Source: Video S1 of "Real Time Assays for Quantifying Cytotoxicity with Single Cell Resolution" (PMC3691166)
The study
The authors tether live target cells to glass through DNA strands attached to the cell surface, then use fluorescence microscopy to count living and dead cells after exposure to antibodies plus serum, blood mononuclear cells or whole blood.

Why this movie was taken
It follows complement dependent cytotoxicity (CDC) over time in the same immobilized cells. Human Jeko-1 lymphoma cells (CD20-positive) are held in a printed array of small clusters and exposed to a humanized anti-CD20 antibody (10 µg/mL) and human serum as the complement source. Propidium iodide (PI, red) is present throughout; it stains dead cells, and living cells are unstained. Insoluble PI can also appear as large diffuse aggregates that are not cells. Single field, taken on an automated imager, covering 4 h; the frame interval is not stated. The dark blue background is not explained. The lines marked "1um" at the edges are an overlay and may not be a true calibration.

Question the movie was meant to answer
Does PI staining of the arrayed cells change during incubation with antibody and serum, and if so, when and where?

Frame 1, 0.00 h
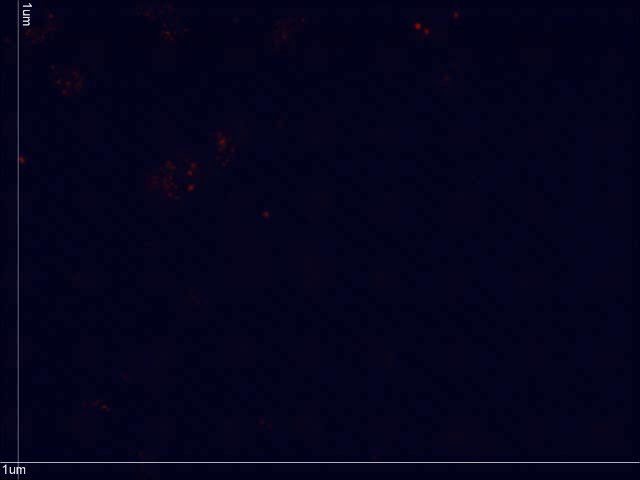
Jeko-1 lymphoma cells, held to the glass in small printed clusters by DNA strands on their surface, are about to be tested against complement. Their CD20 is the target: anti-CD20 antibody bound densely enough can recruit C1q from the serum and start the classical cascade, which deposits C3b and ends in C5b-9 pores through the plasma membrane. Lymphoma cells resist with regulators such as CD55 and CD59 and by shedding or repairing pores, so death depends on whether attack outpaces defence. PI reports the outcome, since it is kept out by an intact membrane and brightens on binding nucleic acid once that barrier fails; it marks lysis, not the earlier antibody binding or C3b deposition.

At the start, the arrayed cells appear to be excluding PI: the printed sites stand only barely above the dark background, and none holds a clear stained cell. Living cells are unstained, so this frame cannot itself show how many are present. A few compact, isolated spots are probably cells that died during handling, before complement could act; several lie between the printed sites, so they are probably stuck to the glass rather than tethered in the array. The larger speckled, diffuse patches fit insoluble PI aggregates better than cells, though some of their brighter points could be dead cells. This sparse signal is the baseline for any later killing.

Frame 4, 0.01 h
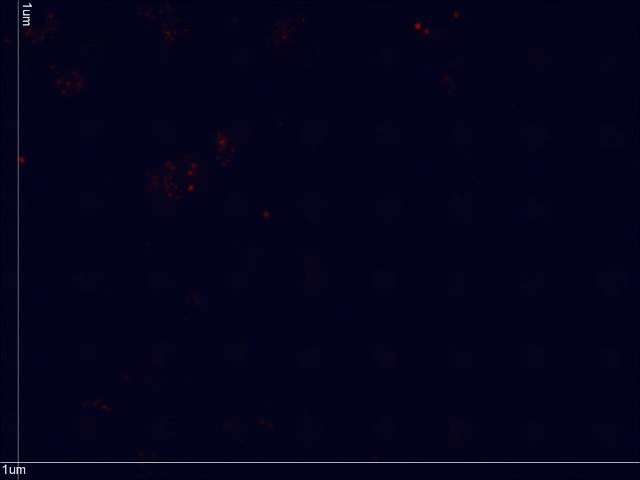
The Jeko-1 cells show no lysis here, and none could be expected, because the movie is still holding its first acquired image and only its compression has settled. The compact PI-positive spots and the speckled patches are therefore unchanged, and the lattice of very faint patches, which marks the tethered clusters, was there from the start and has simply become easier to see.

That faint baseline could be autofluorescence, a little PI held at the cell surface or printed spots, or slight PI in the cells, and one image cannot separate these. Antibody may already be binding CD20 and recruiting C1q, but PI does not report those steps. If C5b-9 pores breach membranes, these lattice sites should brighten and resolve into separate stained nuclei.

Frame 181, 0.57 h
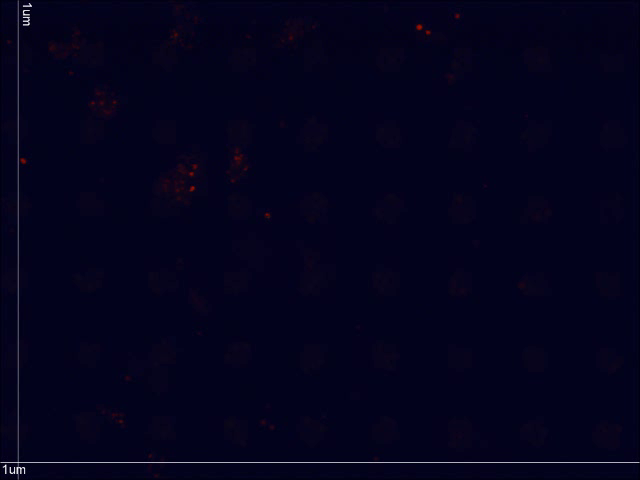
Most tethered Jeko-1 cells still exclude PI after about half an hour, but the first membrane failures may be starting. A faint new PI-positive point has emerged at one array site toward the right, and neighbouring sites there have gained a slight haze. If this is early lysis, C5b-9 is overcoming CD59 and membrane repair in only a few cells, perhaps those with more CD20 or weaker defences. The rest may be accumulating C3b or sublytic pores, which PI would not show. The lattice outlines are also a little clearer, though too faintly to count as killing.

Movement now separates attached spots from loose aggregates. The isolated compact spots stay put while the speckled patches slide across the array, supporting loose PI aggregates. Several of these fixed spots lie between the printed sites, so they are probably earlier dead cells stuck to the glass rather than held by the array's DNA. In the largest patch, three bright points hold position as the surrounding speckle shifts, so those are probably also dead, attached cells beside an aggregate.

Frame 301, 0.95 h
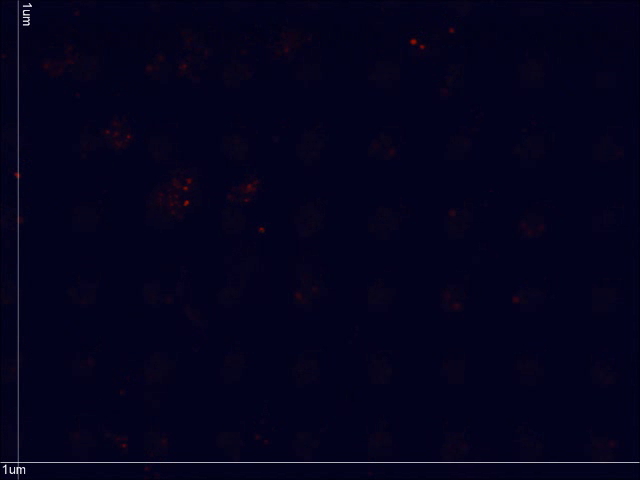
Complement is probably now lysing tethered Jeko-1 cells, supporting the earlier reading of that first point as lysis: it has brightened, and discrete PI-positive points have joined it at several neighbouring array sites. They appear in sequence, first near the right centre and then at sites in the middle and toward the edges. Images arrive only about every 11 min, so the jump at the end is one acquisition's worth of change. Most clusters still hold just one or two stained cells or none, so most cells probably still exclude PI.

This scattered onset suggests that each cell crosses its own threshold as C5b-9 outpaces CD59 and pore removal, probably reflecting differences in CD20 density or defence; the movie cannot show which. The lag is long for complement: in other anti-CD20 assays lysis can be complete within minutes [PMC13017253]. Limited complement, a weakly activating antibody or well-defended cells could each delay it here.

The lattice and isolated dead cells shift together, a stage displacement, whereas some speckled aggregates move independently and should not be counted as new deaths.

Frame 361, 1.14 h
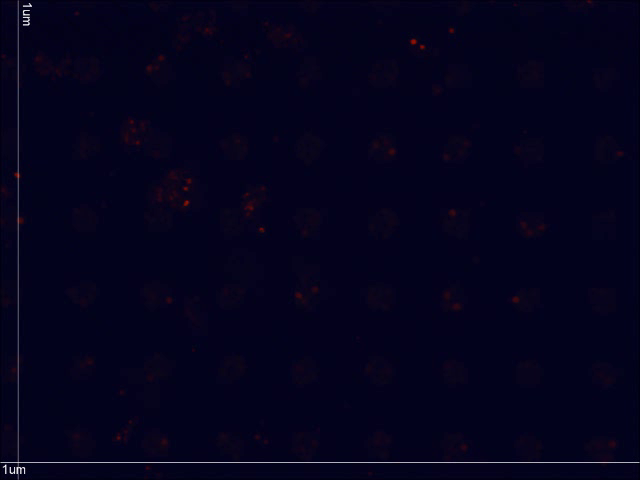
Complement is killing more of the tethered Jeko-1 cells, and the cells breached earlier are filling with PI. Points that were dim at the right-hand and central sites are now brighter in the same places, and one right-hand cluster resolves into about three separate stained cells. This gradual brightening fits PI entering through a leaky membrane and accumulating on nucleic acid, and the fixed positions show that the DNA tethers still hold dying cells.

New or newly distinct points also appear at other sites, including a right-of-centre cluster in the second full row and a few lower sites, so lysis is spreading through the array without a clear front. Stained cells sit in clusters that remain mostly dark, although these neighbours share the same serum and antibody. That favours cell-to-cell differences in CD20 or complement defence over uneven reagent delivery, though local differences remain possible.

The speckled patches keep drifting while the three bright points within the largest stay fixed, strengthening their reading as attached dead cells.

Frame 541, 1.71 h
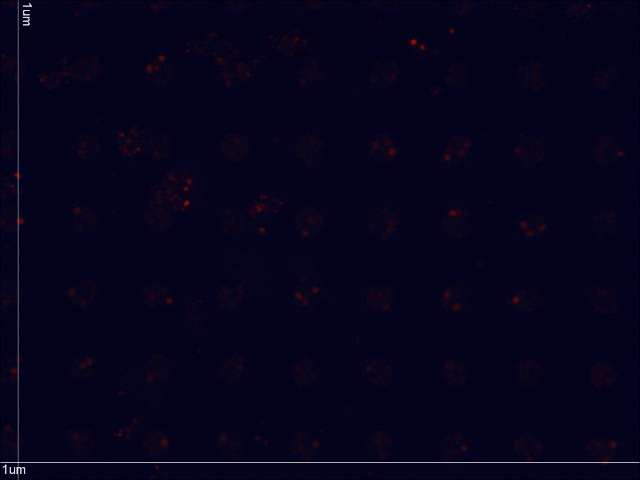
Complement lysis is spreading to clusters that were nearly dark, while cells breached earlier keep their stain. New or clearer PI-positive cells appear at the left edge of the array in the third and fourth rows, and fainter ones in the middle and along the bottom. The left-hand third-row cell is faint by about 1.4 h and stronger by 1.7 h, so its PI signal builds over many minutes. Part of the sharper look at the end may be video refresh.

The long-dead cells near the top stay about equally bright, so a general gain in signal is unlikely to explain the rise. Many newly stained cells remain dimmer than those, perhaps because C5b-9 leaks are still small or PI is still loading.

Onset remains staggered within and between clusters, as expected if cells reach their lytic thresholds separately. Haze is also growing at several sites, possibly from partial entry, but cannot be counted as deaths. The aggregates drift and change shape beside fixed dead cells.

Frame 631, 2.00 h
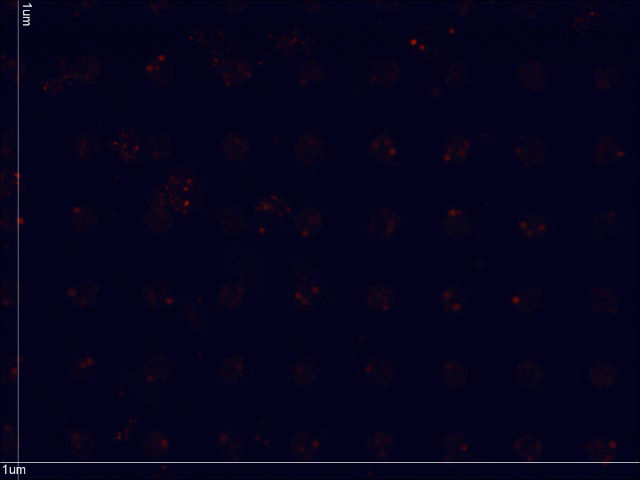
Complement killing continues at about its recent pace: Jeko-1 cells already breached load more PI, and further cells are becoming distinct. Only one new image, taken at about 1.9 h, falls in this interval, so the small visible change reflects a short sampled time rather than a slowing. In that step stained cells rise from about 27 to 34 in the clusters free of aggregates. Cells in the second-row clusters right of centre and at the left edge of the fourth row are brighter in the same places, while the long-dead cells near the top hold steady.

C5b-9 pores are wide enough to pass PI, so such gradual loading probably reflects few open pores, ongoing pore removal, or slow exposure of nucleic acid. Most clusters still have only a few distinct stained cells. Faint points inside several hazy clusters could be the next cells to fail, though they are too weak to count. No stained cell clearly detaches, so the tethers continue to hold the dead. The largest visible changes are loose PI aggregates shifting and reshaping, which are not deaths.

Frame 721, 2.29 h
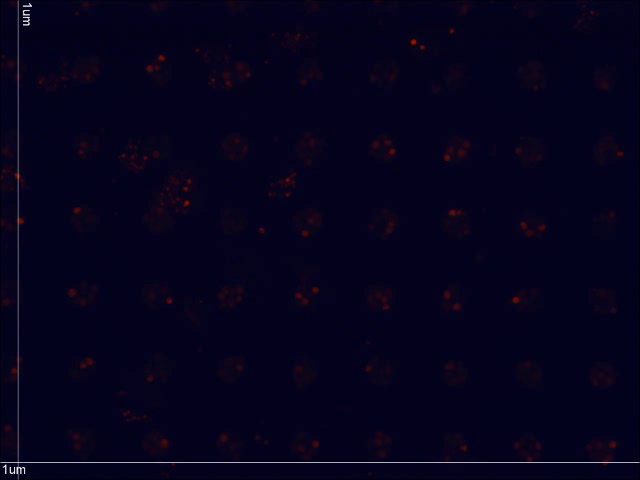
Complement is breaching more Jeko-1 cells, and killing is now reaching deeper into clusters that held only haze. In several of them, including the third cluster of the fourth row and the fourth of the second and third rows, the haze now separates into several dim, cell-sized PI-positive points. The second-row clusters right of centre also show more distinct stained cells. This supports the earlier idea that the faint points were failing cells, although much of the gain comes late and video refresh may sharpen it.

The new points are dimmer than the long-dead cells, which hold steady, so PI has probably only begun loading through a few C5b-9 pores. Having several cells at similar faint levels within one cluster suggests that more resistant cells are now nearing their thresholds.

An aggregate has drifted off a third-row site, leaving a compact stained cell beside it unmoved, which confirms that the cell is attached.

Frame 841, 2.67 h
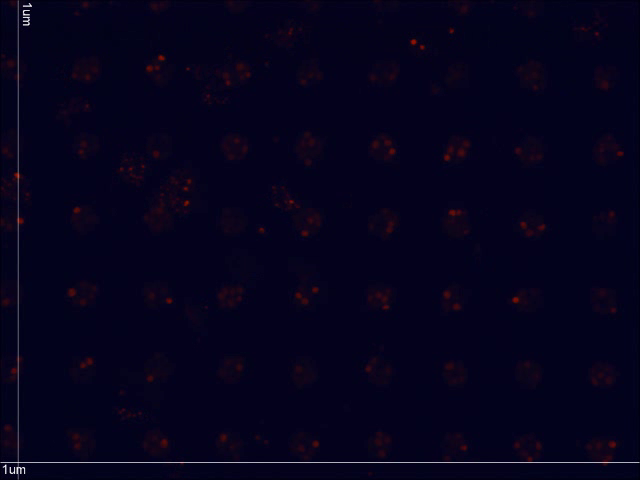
Complement is still pushing Jeko-1 cells past lysis, but slowly: PI is mostly building up in cells already breached rather than entering many new ones. In second-row clusters near the middle, the dim cells of the last interval stay put and become slightly brighter and better separated, and a cell in the right-most third-row cluster is clearer. Much of this gain arrives at the end, where video refresh may exaggerate it. Dim cells that persist and brighten support real membrane failure rather than passing haze.

The response remains uneven. The third cluster of the third row is still almost unstained, although clusters beside it hold several PI-positive cells. Its cells may be better defended, for instance by CD59 or low CD20, or it may simply hold few cells, which PI cannot show.

Aggregates have moved off the left-most first-row cluster and away from the second site of the second row. The stained cells left there are uncovered, not newly killed.

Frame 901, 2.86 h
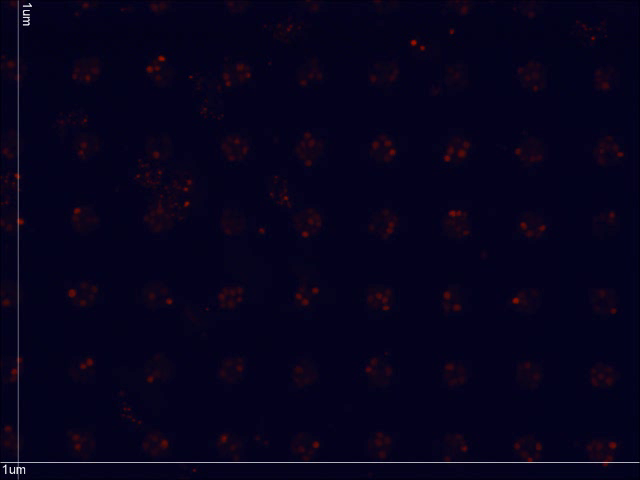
Complement lysis is now involving more of the Jeko-1 cells within each cluster, rather than adding new clusters. Distinct stained cells rise from about 58 to 86 in the clusters free of aggregates, nearly all of which already held at least one. The third cluster of the fourth row and the right-most fifth-row cluster, already partly resolved, now show about five dim cells each, and more appear below the bright pair in the sixth cluster of the third row. Video refresh probably adds some sharpness, but the long-dead cells near the top hold only slightly brighter.

Cells in one cluster tend to become visible at somewhat similar times, more than chance would give, although most of the spread still lies between neighbours. Cells of one line should not be sorted into clusters by CD20 or CD59, so the shared part more likely reflects local conditions, or glow from neighbours. Their dimness suggests partial loading, though limited free PI could also contribute.

The third cluster of the third row is still mostly haze, but its first faint cell-sized point has appeared at its edge. A loose aggregate has drifted against the largest patch, and another has moved away from the third first-row cluster, so the clearer cells there were partly uncovered.

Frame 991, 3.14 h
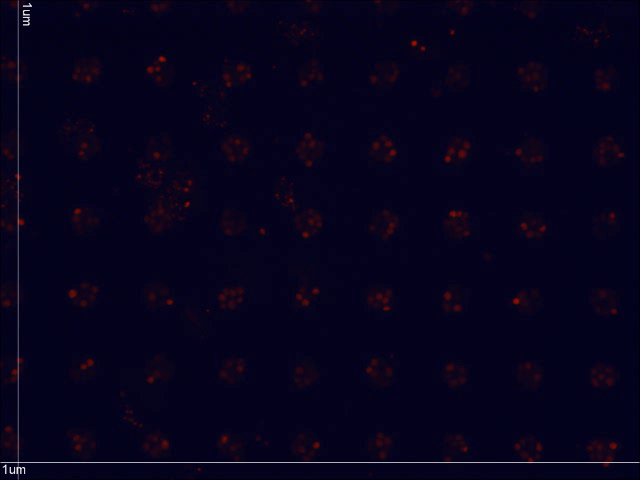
Complement killing continues without a pause: the Jeko-1 clusters gain more PI, and a few more cells become distinct. Only one new image, from about 3.05 h, falls in this interval, which makes the change look small; in it, stained cells rise from about 86 to 94 in the clusters free of aggregates, and most cells already breached brighten slightly in the same places. The third cluster of the fourth row and the right-most fifth-row cluster keep and firm up their groups of dim cells. That persistence supports lasting membrane failure, since PI stays bound to nucleic acid as long as the dead cell remains tethered.

These cells remain dimmer than the long-dead ones, but they are still brightening, so loading has not reached its limit. Slow PI entry through few pores, or slow opening of the nucleus, would explain this better than exhaustion of free PI.

The third cluster of the third row now shows firmer haze with several faint points, probably early PI entry. A loose aggregate has drifted onto the left-most second-row cluster, so its added speckle is not new lysis.

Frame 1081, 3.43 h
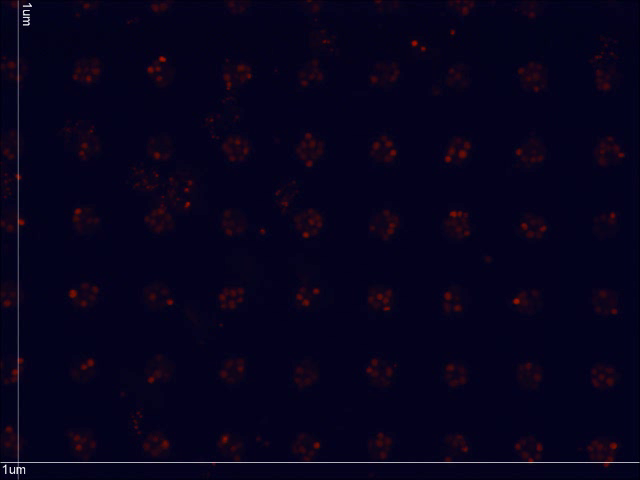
Complement killing is spreading strongly within the array: distinct PI-positive Jeko-1 cells rise from about 94 to 123 in the clusters free of aggregates, and nearly every such cluster now holds three or more. Cells breached earlier also keep gaining PI in the same places, while the long-dead cells near the top stay level, so the rise is not a general gain in signal.

The third cluster of the third row, among the last to stain, separates from haze into several dim, cell-sized points. So this site was not short of cells, as I suggested earlier; its Jeko-1 cells probably resisted longer, through lower CD20, stronger CD59 and pore removal, or a local difference in attack. Video refresh may sharpen them, but the haze was already firming before.

The second cluster of the third row also resolves into a group of stained cells, but an aggregate has partly cleared its upper edge, so some were probably uncovered rather than newly lysed. Loose PI has meanwhile drifted against the third and right-most first-row clusters, and its speckle there is not death. The tethers still retain the lysed cells.

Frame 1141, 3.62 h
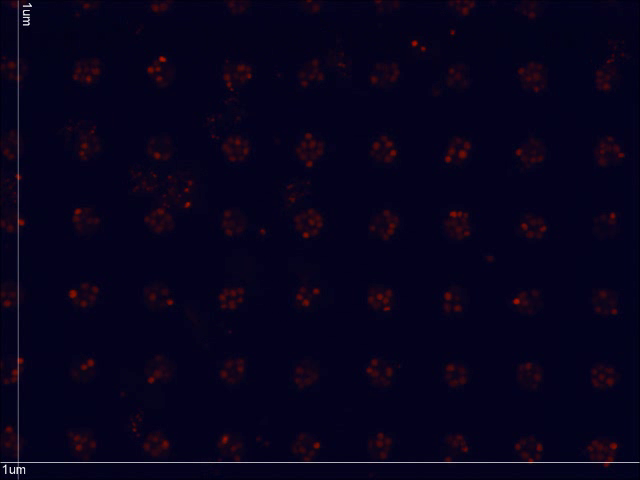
Complement lysis is still advancing: nearly all the tethered Jeko-1 cells brighten in place, and more cross from haze into distinct PI-positive cells, from about 123 to 141 in the clusters free of aggregates within one 11-min step. The dim points in the third cluster of the third row persist and are better separated, which strengthens the reading of slow PI entry there, and in the fourth cluster of the fourth row a faint cell beside the brighter ones is clearer. Video refresh could sharpen single cells, but the long-dead cells near the top do not brighten with them, so the rise belongs to the arrayed cells.

The right-most third-row cluster still shows mainly haze around one or two stained cells. Its remaining cells may be resisting C5b-9, or few may be present. Complement is usually spent within tens of minutes in other anti-CD20 assays [PMC13017253], so killing this late may partly be delayed failure of cells injured earlier; PI cannot separate this from fresh attack.

Loose PI has drifted toward the fourth first-row cluster and partly off the right-most one, so changes there are not deaths. The lysed cells remain tethered.

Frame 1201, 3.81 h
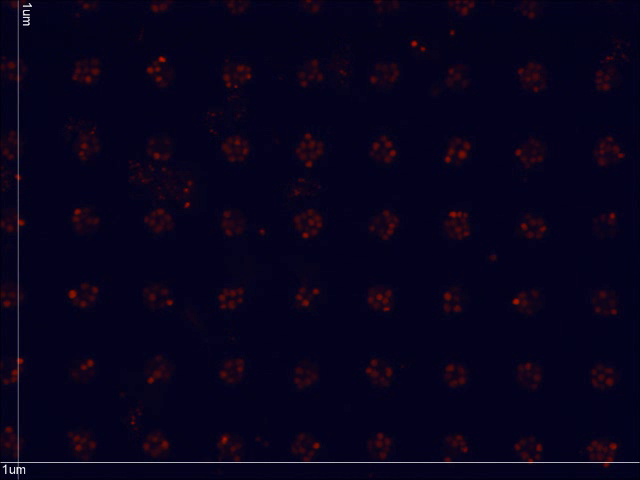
Complement lysis continues at a more modest pace: most tethered Jeko-1 cells gain a little more PI in the same places, and distinct stained cells rise from about 141 to 152 in the clusters free of aggregates. The long-dead cells near the top stay level, so this is loading of newly breached cells rather than a change in gain. The right-most third-row cluster, the least stained site, begins to separate into a few faint points beside its one bright cell, so its other cells may be starting to fail.

No plateau is reached, since the array still brightens with each image. Cells still becoming visible this late are probably those with the strongest defences, or cells leaking slowly through few pores; without a live-cell count, the surviving fraction stays unknown.

The tethers still hold the lysed clusters, while loose PI reshapes beside the attached dead cells in the largest patch. One compact spot between the third and fourth rows keeps moving on its own and growing brighter, so it is unattached and may be a loose cell taking up PI or a small aggregate.

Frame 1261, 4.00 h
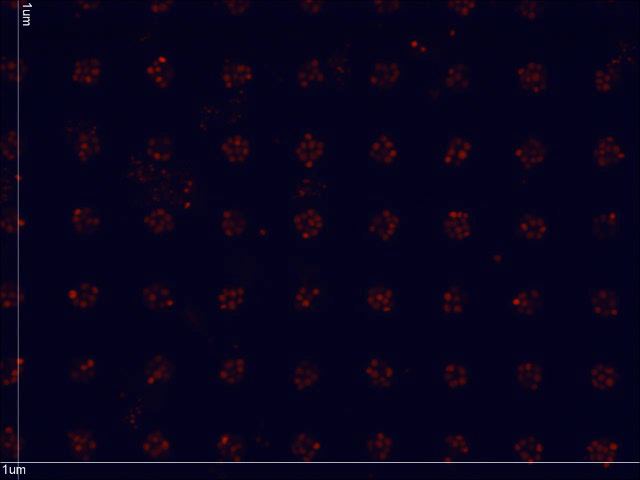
Complement lysis is still progressing when the movie ends: almost all the tethered Jeko-1 cells brighten again in the same places, and distinct stained cells rise from about 152 to 180 in the clusters free of aggregates. Dim cells in the second cluster of the second row and the third of the third row are better separated, and the right-most third-row cluster now shows a few faint cells beside its bright one, though it remains the weakest site. Video refresh adds some sharpness, but the long-dead cells near the top hold level, so the gain is in the arrayed cells.

Over four hours, PI staining rose at every array site, beginning at about 0.6 h in scattered cells and then spreading within clusters, as expected if cells cross separate lytic thresholds. It had not levelled off: the steepest rise came after about 2.7 h, so four hours is not an endpoint. Without antibody-free or serum-free wells here, complement as the cause rests on the experimental design, and PI alone cannot give the surviving fraction.

The tethers still hold the lysed cells, while loose PI drifts and the compact spot between the third and fourth rows shifts again, confirming that it is unattached.

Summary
Anti-CD20 antibody on Jeko-1 cells is expected to recruit C1q and drive the complement cascade to C5b-9 pores. PI reports only the last step, loss of the membrane barrier. At 0 h the printed sites were barely above background, with only a few probable earlier deaths and loose PI aggregates. The first faint new PI-positive cell appeared at about 0.6 h. In 31 clusters free of aggregates, distinct stained cells then numbered about 16 at 1.14 h, 27 at 1.71 h, 50 at 2.29 h, 86 at 2.86 h, 123 at 3.43 h and 180 at 4.00 h. Staining did not level off: all 31 clusters brightened between 3.43 and 4.00 h while the long-dead cells stayed level. Apparent pauses near 2.0 and 3.1 h are not biological, since a new image arrives only about every 11 min and those intervals each held one. Staggered onset fits cells crossing separate thresholds, probably set by CD20 density and complement defences. Lysed cells stayed tethered.

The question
Yes: PI staining of the arrayed cells rises throughout incubation. It is first visible at about 0.6 h, is scattered across the array by 1.14 h, is present at nearly every site by 2.29 h and involves three or more cells at most sites by 3.43 h, with the steepest rise after about 2.7 h and no plateau by 4 h. It develops within fixed cluster positions without a clear front; drifting aggregates are excluded. Exact onset of a single cell is limited by the 11-min sampling and by compression, which hides faint cells. The movie does not show the surviving fraction, since living cells are unstained, and it contains no antibody-free or serum-free control, so attributing death to complement rests on the experimental design.

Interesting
1. Killing is slow. In other anti-CD20 assays lysis can finish within minutes and complement convertase activity fades by about 20 min [PMC13017253], yet here most cells become PI-positive after 2 h. Limited complement, a weak antibody, delayed death of injured cells, or death unrelated to complement could explain it. Sure of the timing, unsure of the cause. Test: heat-inactivated serum and antibody-free wells, and washing out serum at 30 min.

2. PI loads gradually. Cells stained by 1.14 h more than double in brightness by 4 h, and later ones average about half as bright but are still rising, so they have not settled at a dimmer level. Few pores, pore removal or slow nuclear opening are possible. Test: single-cell traces from raw images at several PI doses, ending with detergent.

3. Cells in one cluster fail at different times, yet clusters share timing slightly more than chance, and the right-most third-row cluster lags. The CD20/CD59 ratio tracks sensitivity between lymphoma lines [PMC9210731]; whether it does so between single Jeko-1 cells is a guess. Test: measure both per cell, then block CD59.

4. Early-lysed cells keep position and PI for about three hours in serum. This matches heat-killed cells, whose DNA was not degraded by serum over 3 h, unlike late apoptotic cells, where serum DNase I acted [PMC4047901]. That suggests, but does not prove, necrotic rather than apoptotic death. Test: add DNase I and track PI and detachment.

